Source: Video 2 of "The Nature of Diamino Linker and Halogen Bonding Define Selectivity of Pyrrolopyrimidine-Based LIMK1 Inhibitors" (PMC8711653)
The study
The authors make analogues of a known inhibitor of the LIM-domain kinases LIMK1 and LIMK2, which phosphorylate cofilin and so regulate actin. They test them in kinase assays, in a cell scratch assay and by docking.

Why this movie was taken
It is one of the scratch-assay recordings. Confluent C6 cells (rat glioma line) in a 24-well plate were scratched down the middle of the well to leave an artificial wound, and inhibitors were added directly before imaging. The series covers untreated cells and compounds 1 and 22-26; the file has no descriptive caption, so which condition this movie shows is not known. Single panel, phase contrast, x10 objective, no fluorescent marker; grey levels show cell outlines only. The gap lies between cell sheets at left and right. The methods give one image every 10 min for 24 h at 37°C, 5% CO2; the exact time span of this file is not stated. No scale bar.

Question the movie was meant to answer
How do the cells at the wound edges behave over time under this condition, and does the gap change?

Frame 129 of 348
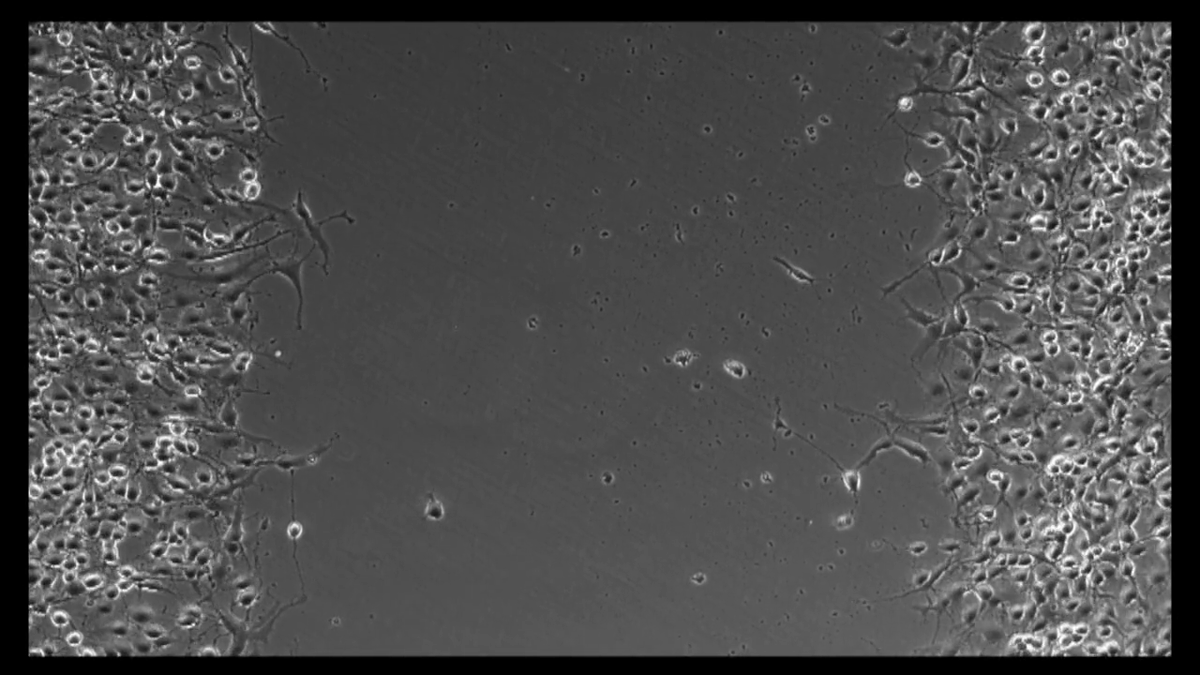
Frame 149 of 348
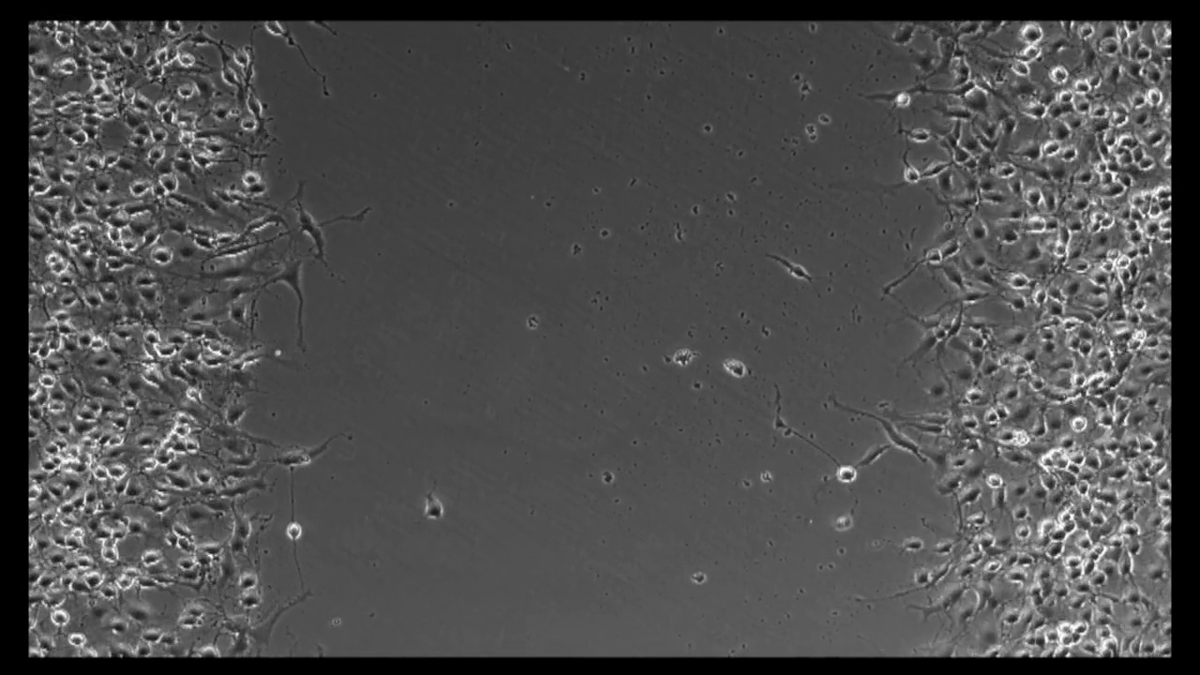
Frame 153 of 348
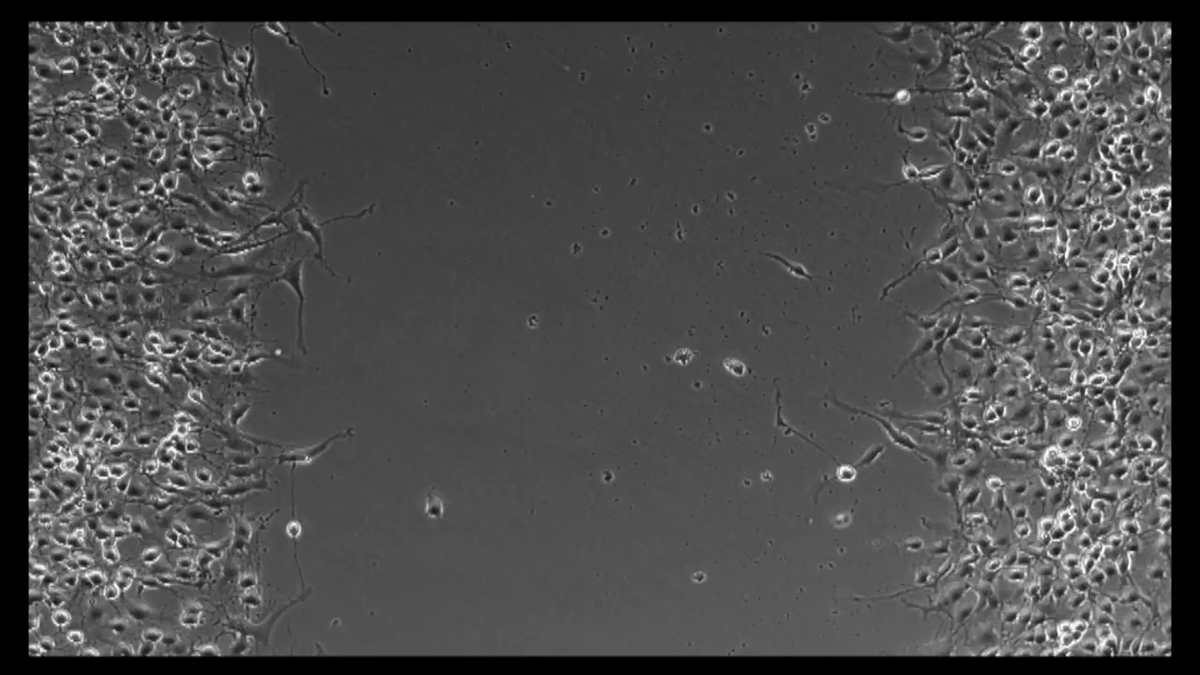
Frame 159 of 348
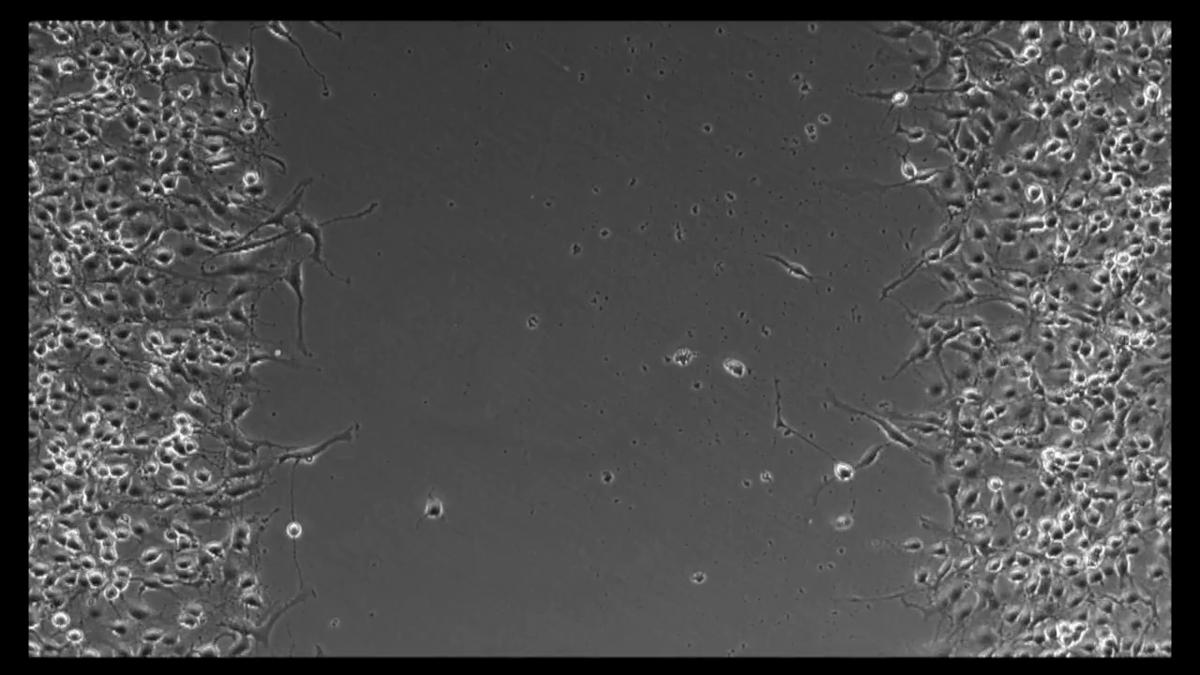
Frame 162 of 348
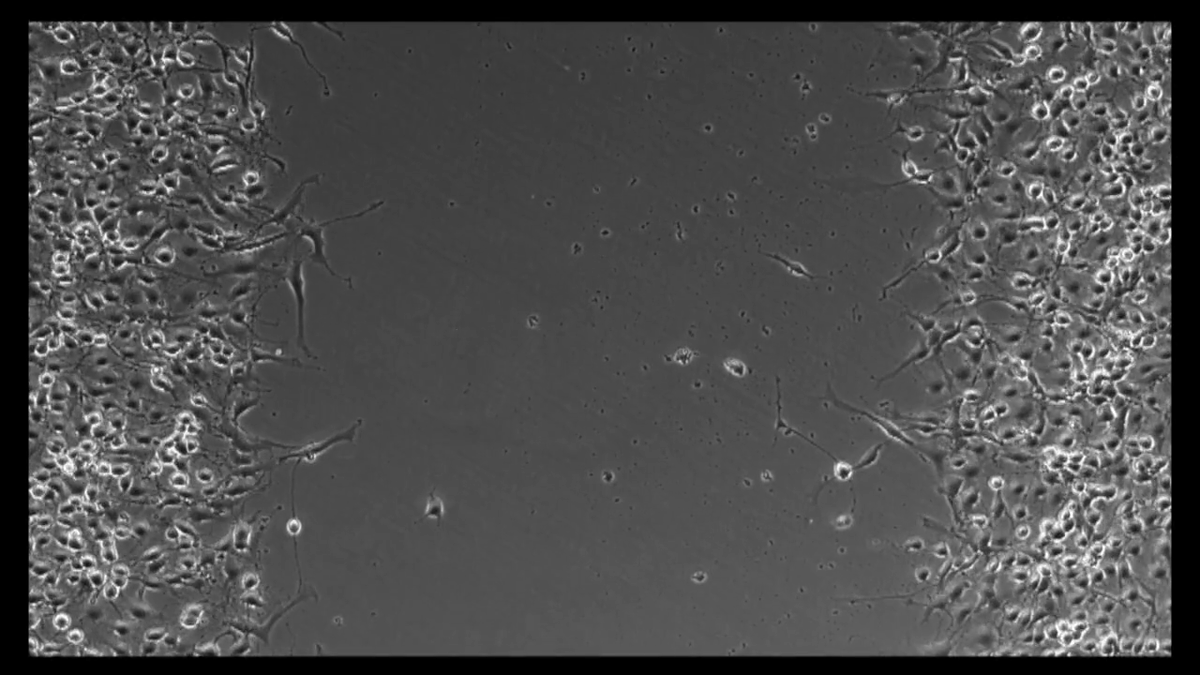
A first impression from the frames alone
The far end of one cell keeps growing a process while its body rounds and re-flattens twice. Seen: after the body slides away, the end of its thread sprouts a process that lengthens from about 110 onward through phases when the body is round (around 149-162 and 225-318). The body re-flattens at about 166-169 and again at about 322-329 with no separate daughter. Usually rounding goes with loss of protrusion throughout the cell. Inference: the thread may isolate a front with its own actin and microtubule supply from contraction in the body, like a neurite.

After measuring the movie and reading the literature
A cell's distant tip grows while its body rounds
In one glioma cell in a well treated with a LIM-kinase inhibitor, the tip of a long thin process grew in bursts for about 14 hours, both while the distant cell body was bright and rounded-up and while it was flatter.

What is untested comes first. The idea that the thread isolates a front with its own actin and microtubules needs live labels or cutting of the thread, and neither is possible here. A drug effect needs counts in treated and untreated wells, which I did not make. The count is one measured cell.

That cell spreads into a spindle near the right edge of the scratch. Between frames 80 and 105 its body slides towards the sheet, leaving a thread that ends in a spread foot. From about frame 106 a process grows from that foot. After removing 21 px of drift, its tip advances about 100 px in about 14 h; the movie holds 145 exposures, fitting 24 h.

Growth occurred in 2 of 2 bright-body phases and in the flatter phase between them: about 15 px while the body was a sphere (frames 144-166), 21 px while flatter, and about 47 px by frame 300 in the second bright phase. So growth does not need a flat body. Full independence is not shown: pauses at 168-185 and 219-231 fall at changes of body shape, and the first burst begins just before full rounding. Automatic tips fail after frame 300, where I rely on the pictures. My thread-darkness test also scored 68-75% before the thread existed, so the connection rests on what is visible.

The first reader's account needs two changes. The second phase is an ovoid, not a sphere. And a neighbour touches the cell before rounding, overlaps its body and emerges on the other side, so contact may cause part of the rounding; the bright phase nevertheless outlasts the crossing. A failed division in the first phase is possible without a chromatin label.

Of four other movies opened, one (Video 1) has a roughly similar cell, by eye, with debris and a second rounding cell close by. Sparse views of Videos 3, 5 and 7 show none, but their gaps fill early.

Figure 3 identifies this movie as compound 22. The paper reports velocity only; the supplement was word-searched, not read in full.

The likeliest account is two-step migration, long known in neurons; C6 nuclei also move with myosin II inactive. What is left is one glioma cell doing this through two rounding cycles. The few searches found no report of that combination. I rate it an ordinary behaviour in a new setting.

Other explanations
1. The crossing neighbour causes body rounding (about 40%, compatible with the main explanation). For: contact precedes rounding, and the neighbour passes at frames 166-232. Against: the bright ovoid phase lasts to about 322, well after the neighbour's body has left; one event only.
2. Failed or delayed mitosis in bright phase 1 (about 15%). For: a sphere for about 1.7 h. Against: one body re-flattens and the nearby spindle cell is visible before it. No chromatin label.
3. Tip growth partly coupled to body shape (about 25%). For: pauses at 168-185 and 219-231. Against: bursts at 233-257 and 284-300 with no body change.
4. Distal process is another cell or residue (about 5%). For: my thread test does not discriminate. Against: thread visible by eye, no second body, active growth, body flattens into it.
5. Growth only while the body is flat (under 5%). Against: growth at 144-156, 233-257, 284-300.
6. Drift or debris (under 5% for the net growth). Drift is removed; debris affects late values.
7. Scratch grooves set the direction (about 30%, direction only). No groove is visible under this process.

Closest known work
PMC7490296 (opened, a check, passages): the nearest. Neurons migrate by leading-process extension and then body translocation, with traction at the process growth cone. Same: the front grows and the body follows. Left as new: one C6 glioma cell, under a LIMK inhibitor, whose body brightens and re-flattens twice during tip growth.
PMC3972233 (opened, a check, passages): C6 cells made bipolar on micropatterns; the nucleus moves by dynein, active myosin II dispensable; ends protrude and retract. Differs: confined cells, no rounding, no LIMK inhibitor.
PMC4253441 (opened, a check, passages): LIMK-cofilin inhibitors in glioblastoma invasion; the passages returned do not describe this behaviour.
PMC10924819 (title and abstract only): growth cone on migrating neurons. PMC4920171 (title and abstract only): leading-process extension kept when body movement fails.

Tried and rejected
Phase-correlation drift failed on a function argument; debris tracking replaced it. First tip trace jumped between points (slope 0.02 in bright phase 1, -5.44 at the end); replaced by a check. Bright-pixel count as body size failed because neighbours enter the box. Thread-darkness test is not used as evidence: frames before the thread formed score 68-75%. No count of similar cells per movie and no correlation test were made, so neither frequency nor full independence is claimed.

